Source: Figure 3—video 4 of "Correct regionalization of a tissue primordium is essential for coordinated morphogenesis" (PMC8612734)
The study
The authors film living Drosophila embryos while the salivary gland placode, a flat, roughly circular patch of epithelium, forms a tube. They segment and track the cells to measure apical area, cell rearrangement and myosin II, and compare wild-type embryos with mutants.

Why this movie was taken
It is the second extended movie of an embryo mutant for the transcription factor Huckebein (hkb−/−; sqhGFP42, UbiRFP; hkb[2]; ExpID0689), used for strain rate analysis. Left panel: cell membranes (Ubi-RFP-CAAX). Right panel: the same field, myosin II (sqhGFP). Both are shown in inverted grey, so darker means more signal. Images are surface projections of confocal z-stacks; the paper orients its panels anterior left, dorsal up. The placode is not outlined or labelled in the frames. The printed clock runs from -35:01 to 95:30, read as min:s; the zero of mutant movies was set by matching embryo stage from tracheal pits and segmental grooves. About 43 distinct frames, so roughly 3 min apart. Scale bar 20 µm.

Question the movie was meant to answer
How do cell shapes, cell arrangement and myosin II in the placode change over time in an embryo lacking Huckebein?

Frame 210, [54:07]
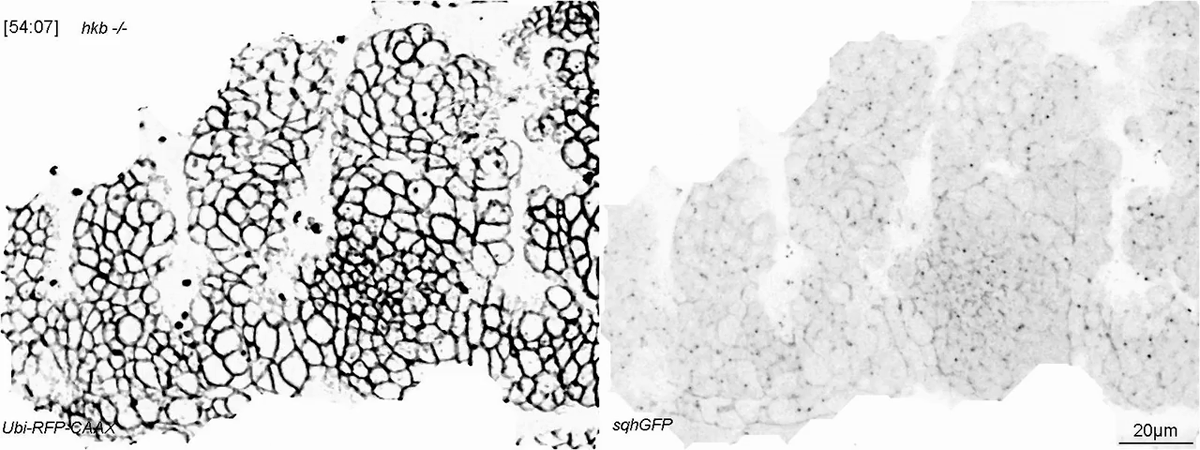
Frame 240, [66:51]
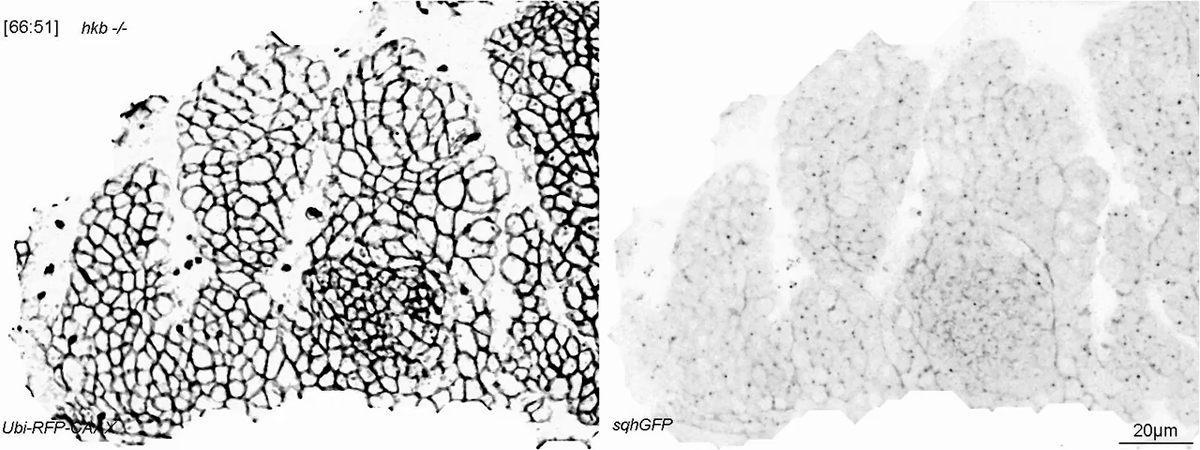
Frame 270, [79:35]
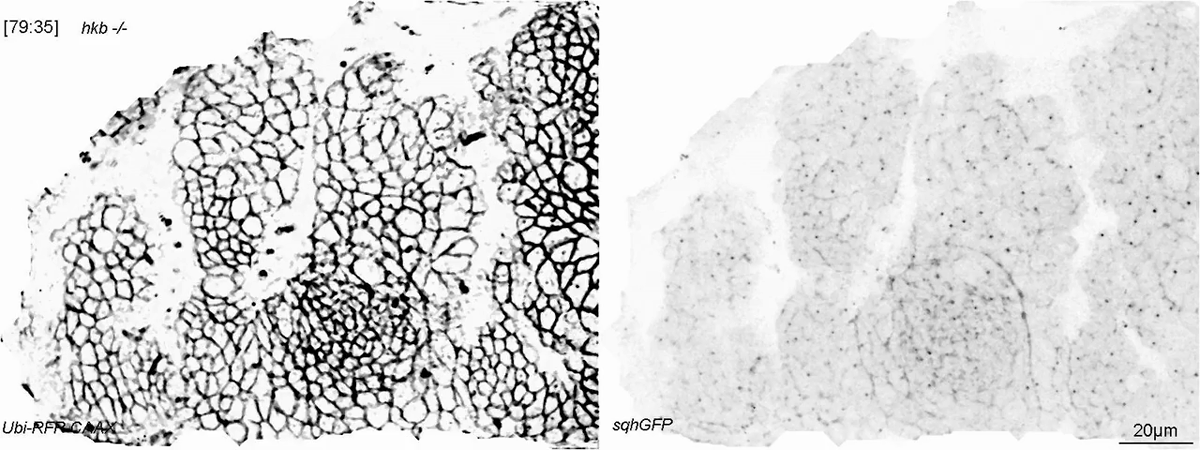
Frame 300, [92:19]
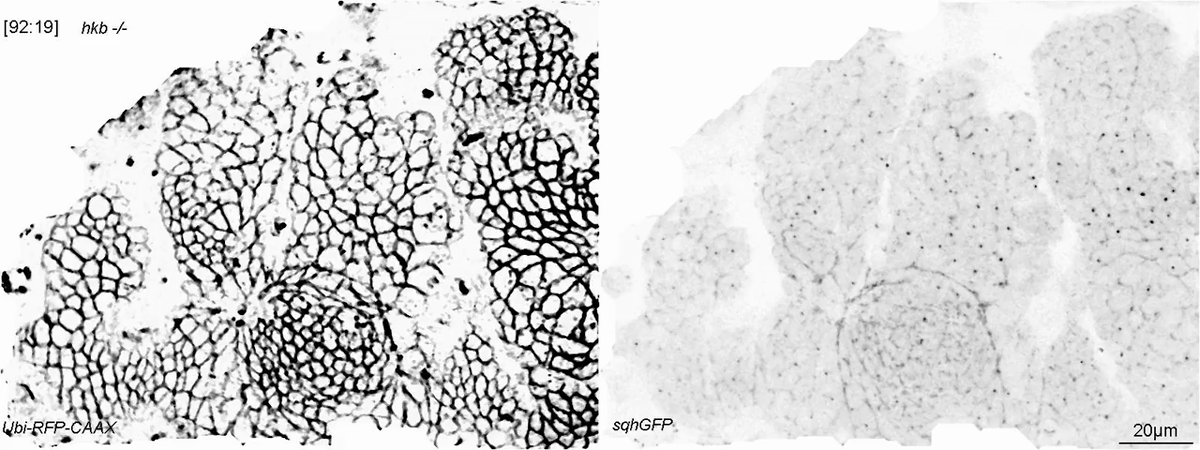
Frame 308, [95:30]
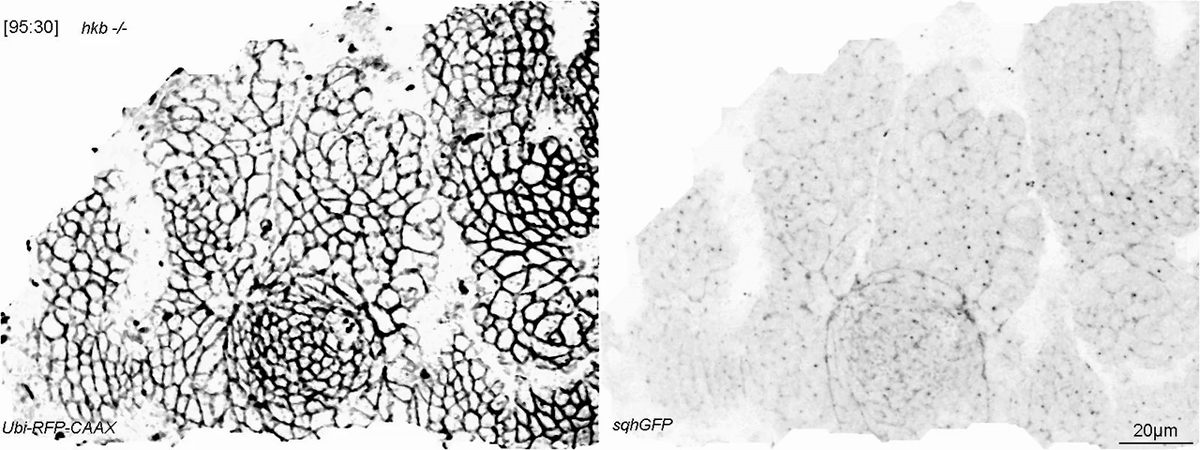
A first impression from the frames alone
Several concentric myosin strands, not one cable, form over rows of thin rim cells. Seen: from about 70 min myosin lines run parallel to the outer arc, and by 92:19-95:30 several rows of thin cells curve around a disc of polygons. Established: the wild-type placode is described as having a single boundary cable. Inference: either circumferential tension is shared across rows when constriction lacks a focused point, or the rows are the slanting walls of a wide bowl, compressed by the projection. If the strands are real they could form by repetition, each row copying the alignment of the one outside it.

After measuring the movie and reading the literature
Extra myosin lines inside a sinking gland rim
In two fly embryos lacking Huckebein, short myosin lines run parallel to the single strong ring around the future salivary gland, but they are no more aligned than the cell edges they sit on, so they are most simply the ordinary edges of cells stretched around a rim that seems to be folding inwards.

The tests that would settle this, cross-sections through the rim and laser cuts in successive rows, cannot be run on these projections. The one substitute I could run came out without support: myosin on rim-parallel cell edges was not reliably stronger than on radial edges (1 of 12 comparisons at p<0.05, none of 6 in this movie). That test is weak, with only 9-17 radial pieces per band in this movie.

What is seen is modest. The placode is ringed by one myosin cable, tense in wild type. Late in this movie, thin lines run parallel inside it, anteriorly and dorsally. At least three long lines ran along the rim and none across it in each of 3 frames; the sister mutant gave 6, 4 and 2 against none. Moving the rim outline onto other tissue matched this in 2, 1 and 0 of 15 trials here, and 0, 0 and 7 of 15 in the sister, so 5 of 6 mutant frames are unusual and one is not. The lines are pieces in sectors, not rings. A first, distorted method found nothing, and epidermis gives similar profile peaks.

What they are follows from the membranes. The membrane channel alone yields as many or nearly as many rim-parallel lines, and the myosin lines lie on membranes in 5 of 6 mutant frames, weakly in the sixth. Cells at the edge are 1.5-2 times longer along the rim than across it in 3 of 3 frames, and round further in. Stretched cells have long edges along the rim, and ordinary junctional myosin on those edges draws parallel lines.

Folding probably adds to it, by inference. In the sister a gap opens between cable and disc; here the authors mark an invagination along the dorsal rim in the last frame and describe subduction at the boundary. The outermost cells are truly longer, so tilt alone is not enough.

Absence in wild type was not shown: one measured embryo has an inner line in both frames, within its null.

The paper already reports elongated peripheral cells in hkb mutants. Its Figure 4G shows an unremarked late rise in circumferential myosin bipolarity, the best reason to keep a real re-polarisation open, at 8%. Its strain plots stop near 60 min. The nearest paper, PMC10869137, reports short myosin cables inside fixed hkb placodes. Left as new: live timing and rim-parallel arrangement in 2 embryos. Tension, and copying between rows, remain untested.

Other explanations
A. Load-bearing multi-row cables sharing circumferential tension: about 8%, lowered after a check. For: rim-parallel bias; the paper's Figure 4G shows circumferential myosin bipolarity rising in hkb mutants after about 50 min, cable cells excluded by Methods. Against: no reliable junctional excess (1 of 12), membranes alone give the same lines, pieces are short, similar line in one wild type. No recoil test possible.

B. Pure projection of steep walls with lateral myosin: about 8%. For: gap in the sister, dorsal invagination drawn by the authors. Against: true lengthening of outermost cells; lines on membranes. Needs cross-sections.

C. Myosin around dying or dividing cells (PMC10869137): about 4% as main cause. For: dark debris-like spots in the disc at 300-308. Against: lines follow the rim. No death marker here, so untested.

D. Each row copying the row outside: no support and not testable with about 9 time points and no tracking.

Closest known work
Nearest, PMC10869137 (opened, passages only, figure not seen): fixed hkb mutant glands have aberrant myosin and actin along multiple junctions, short cables inside the placode (its Figure 3K-L legend) and a misshapen boundary cable, often at dying cells. What is left as new: live timing, and that the pieces run parallel to the rim beside stretched cells, in 2 embryos.
PMC6089598 (opened, passages): wild-type junctional myosin enriched circumferentially, with short circumferential mini cables during rosettes. Same geometry, other stage and genotype.
PMC3562440 (opened, passages): a single tense boundary cable placed by Crumbs; no inner series in passages read.
PMC5338918 (opened, passages): boundary cable plus occasional short cables across several cells in wild type.
PMC10808230 and PMC7008249 (not opened, abstracts only): periodic actin cables in tracheal tubes; Rho-kinase polarity at the placode boundary, isotropic in inner cells.

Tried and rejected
Unrolled-rim peak counts: no enrichment, strips distorted. Profile peaks as proof: ordinary epidermis gives similar peaks. Junctional myosin excess on rim-parallel edges: not reliable, 1 of 12. Myosin-specific lines: membranes give similar counts. Mutant-specific lines: not shown; wild type has one inner line in each of 2 frames, itself within the null. Row-by-row repetition: cannot be timed. First sister crops missed the placode and were redone.

